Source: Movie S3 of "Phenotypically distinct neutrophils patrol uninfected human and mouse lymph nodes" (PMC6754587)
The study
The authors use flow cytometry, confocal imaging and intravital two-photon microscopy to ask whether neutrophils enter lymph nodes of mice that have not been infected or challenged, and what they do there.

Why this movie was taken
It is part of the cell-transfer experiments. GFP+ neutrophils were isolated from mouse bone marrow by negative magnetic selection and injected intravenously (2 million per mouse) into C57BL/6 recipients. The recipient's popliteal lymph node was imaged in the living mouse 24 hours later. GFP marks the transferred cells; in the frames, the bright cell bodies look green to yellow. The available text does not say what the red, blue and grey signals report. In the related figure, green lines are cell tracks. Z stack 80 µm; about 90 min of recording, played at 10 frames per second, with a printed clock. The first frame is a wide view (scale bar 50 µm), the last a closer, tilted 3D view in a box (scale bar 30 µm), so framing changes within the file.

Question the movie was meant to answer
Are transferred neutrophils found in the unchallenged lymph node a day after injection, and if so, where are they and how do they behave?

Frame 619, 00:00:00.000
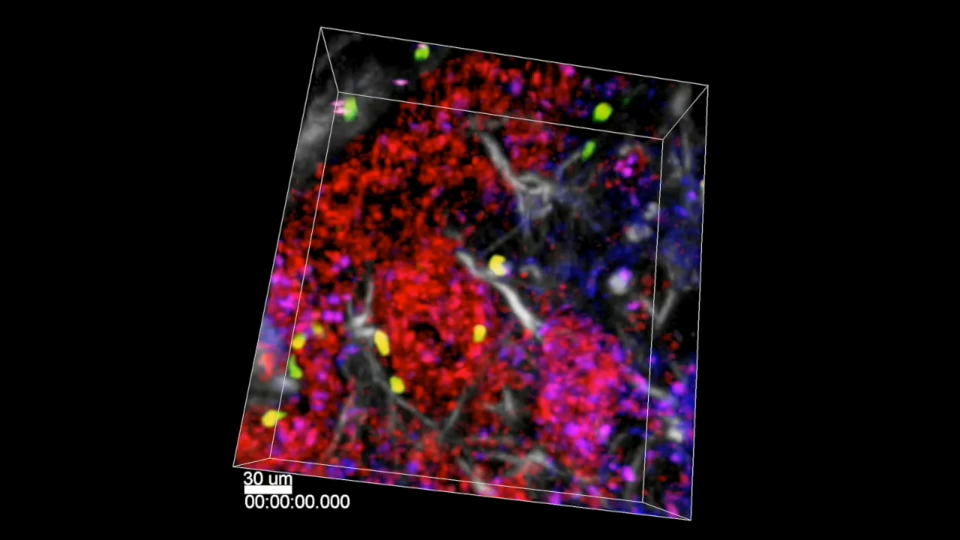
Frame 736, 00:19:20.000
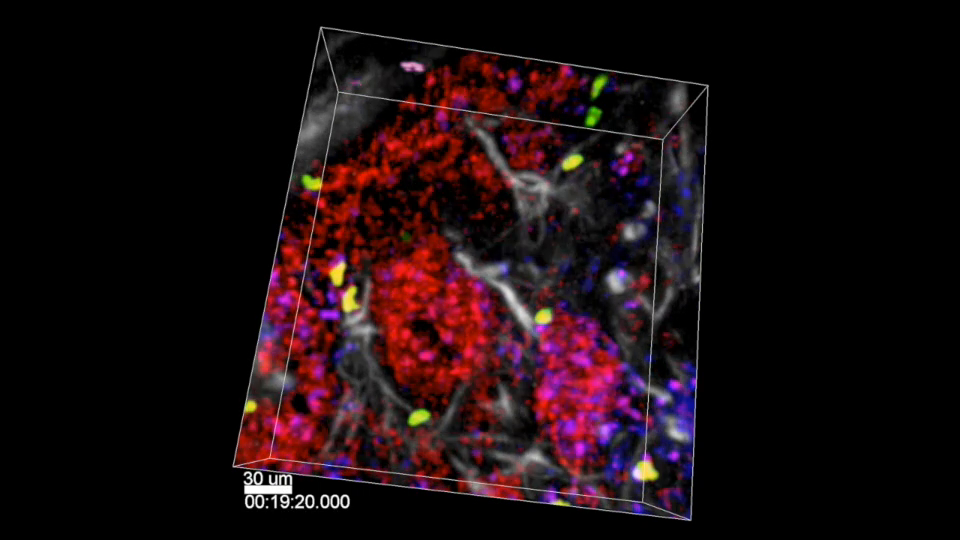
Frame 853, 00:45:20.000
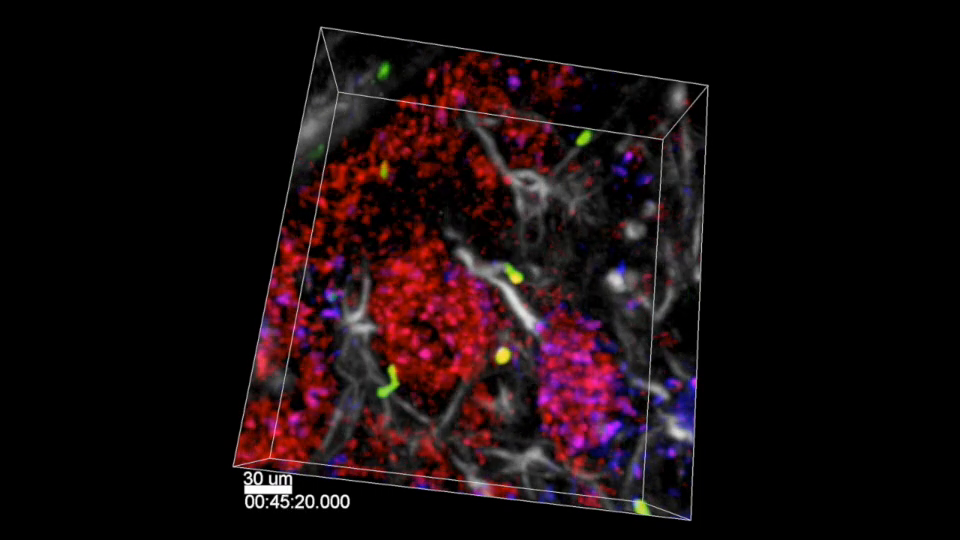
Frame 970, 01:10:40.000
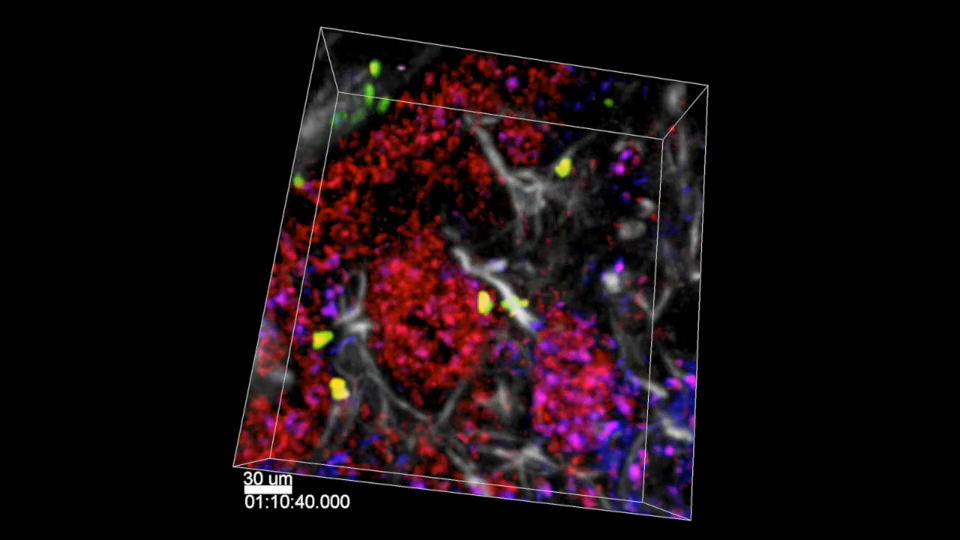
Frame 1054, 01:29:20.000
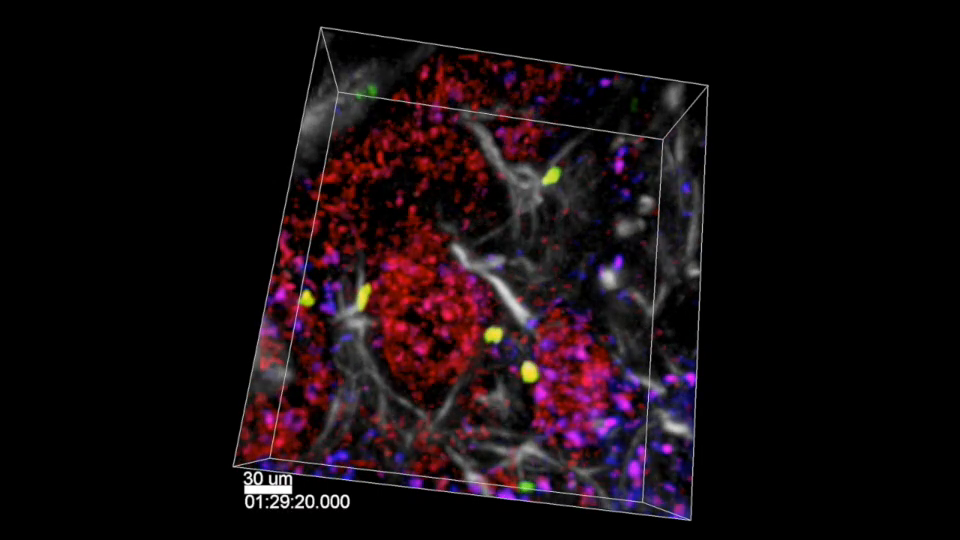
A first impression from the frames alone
Neutrophils circle the profile's edge but almost never occupy its interior, although they cross a thick collagen bundle. Seen: GFP+ cells slide along the fibre-lined edge early on, one probably rounds it by about 38 min, and others pause beside it until the end. Only one briefly overlies the profile. One neutrophil crosses the collagen bundle outward at about 71 min, and probably the same cell lies back inside it by 84-90 min. Inference: dense collagen does not exclude these cells, so the profile itself may be selectively closed, through its lymphatic wall, packed LYVE-1+ macrophages or a cue held at its edge. If so, neutrophils arriving from blood in a resting node would patrol outside sinuses rather than within them. Marker identities come from the notes, not from the supplied background.

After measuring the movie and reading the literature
Neutrophils skirt one dense lymph-node nodule
In one resting mouse lymph node, transferred neutrophils crawl around one compact, densely stained nodule for 90 minutes and almost never overlie its interior, much as neutrophils are already known to stay outside the node's B-cell follicles.

The decisive test, cell distance to the nodule surface in the original 3D stack with markers for what the nodule is, cannot be run on this file. What follows is projection evidence from one nodule in one node.

Within that limit the first reader's observation holds. Over 135 volumes no transferred neutrophil was detected in the nodule's inner core and 3 detections fell within r<0.9, against 157 just outside, a rim about three times denser than the field. The wide view of the same stack agrees. The clear overlap lasts a few minutes near frames 689-699, and no faint cell hides in the core.

Several measurements cut the other way. Randomly placed ellipses are as empty in 12-20% of cases, and a looser outline abolishes the depletion. The stronger test rotates edge-contacting track fragments: 1 of 12 entered against 5 expected (p=0.012). It apparently omits the brief excursion, which was too short to link; about 2 of 13 would be weaker, and was not recomputed. Fragments are not independent cells, and two dominate the rim. The rendering is not a simple maximum projection, though neutrophils stay equally bright over red.

The collagen argument is not established. One cell crosses the bundle in projection near 71 min and probably returns near its lower end; it may have passed above or below.

What closes the nodule is untested. The title card calls red LYVE-1 (lymphatic vessel), but here it is packed, stationary puncta rather than the sheets of Movie S7. A generally closed lymphatic sinus does not fit: the paper counts some neutrophils inside LYVE-1+ vessels (Fig. 2B), and lymph-delivered resting neutrophils move about the LYVE-1+ medulla (PMC8231499). The simplest account, inferred, is a dense follicle-like or macrophage-rich nodule that neutrophils skirt.

That behaviour is of a known kind. The source paper says neutrophils are rarely in follicles at rest; its Fig. 3A shows tracks from this experiment without compartment analysis. The nearest paper opened, PMC4401519, reports neutrophils in challenged nodes avoiding follicle borders and migrating along them. What is left as new is the same behaviour at one small, unidentified nodule in a resting node. None of four other movies contains such a structure, so repeatability is untested.

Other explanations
1) Sparse sampling and a few edge-loving cells (about 20%). For: 12-20% of random ellipses are as empty, a looser mask shows no depletion, and two fragments supply much of the rim. Against: rotation test, with the limits stated. 2) Selective closure of a lymphatic sinus by its wall or LYVE-1+ macrophages (about 15%). For: the title card calls red LYVE-1 lymphatic vessel. Against: the paper counts a minority of neutrophils inside LYVE-1+ vessels (Fig. 2B), S7 shows one leaving a vessel, and lymph-delivered resting neutrophils move in the LYVE-1+ medulla (PMC8231499). That contradicts a general barrier, not one at this structure. 3) Display occlusion by dense red (about 5%). For: blue in cell pixels is below background in 56% of pixels at the brightest blue (41% in the wide view), so this is not a clean maximum projection, though blue fading may contribute; and the excursion grows and shrinks in place. Against: cell green is unchanged over red (216-219; only pixels already bright enough were included) and no dim cell hides in the core. The collagen step of the first reader's argument is not shown: the cell could pass above or below the bundle.

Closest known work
Nearest: PMC4401519 (opened by passages). In challenged inguinal nodes neutrophils enter medulla and interfollicular zones, avoid crossing follicle borders, migrate along them, and enter after laser damage. Same: edge travel with an empty interior. Differs: inflamed node, B cells marked, follicles. PMC8231499 (opened by passages): lymph-delivered resting neutrophils stay in LYVE-1+ sinuses and do not infiltrate follicles; same exclusion from follicles in resting popliteal node, but the LYVE-1+ sinus region is open to them. PMC6754587 (source, opened by passages): rarely in follicles at rest. PMC12672535 (opened by passages): rounded medullary B cell nodules of about 90 um wrapped by LYVE-1+ cells; similar shape, but in mucosa-draining nodes and no neutrophil result in the passages read. Left as new: only the same behaviour at one small, unidentified, LYVE-1-antibody-labelled nodule in a resting node.

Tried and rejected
A first automatic mask spilled into the rim and showed no depletion; replaced by a hand-fitted ellipse and reported as evidence that the result depends on the outline. One combined script returned nothing and was split. Depth recovery from the two renderings failed (median error 5 px, fit wandered from the drawn box), so no depth claim is made. Red puncta as motile lymphocytes: rejected by slow texture change. The neighbouring magenta ball looks empty (1 detection against 40 expected), but only 3 fragments touch it and the rotation test is uninformative (p=0.30), so it is not a second case.

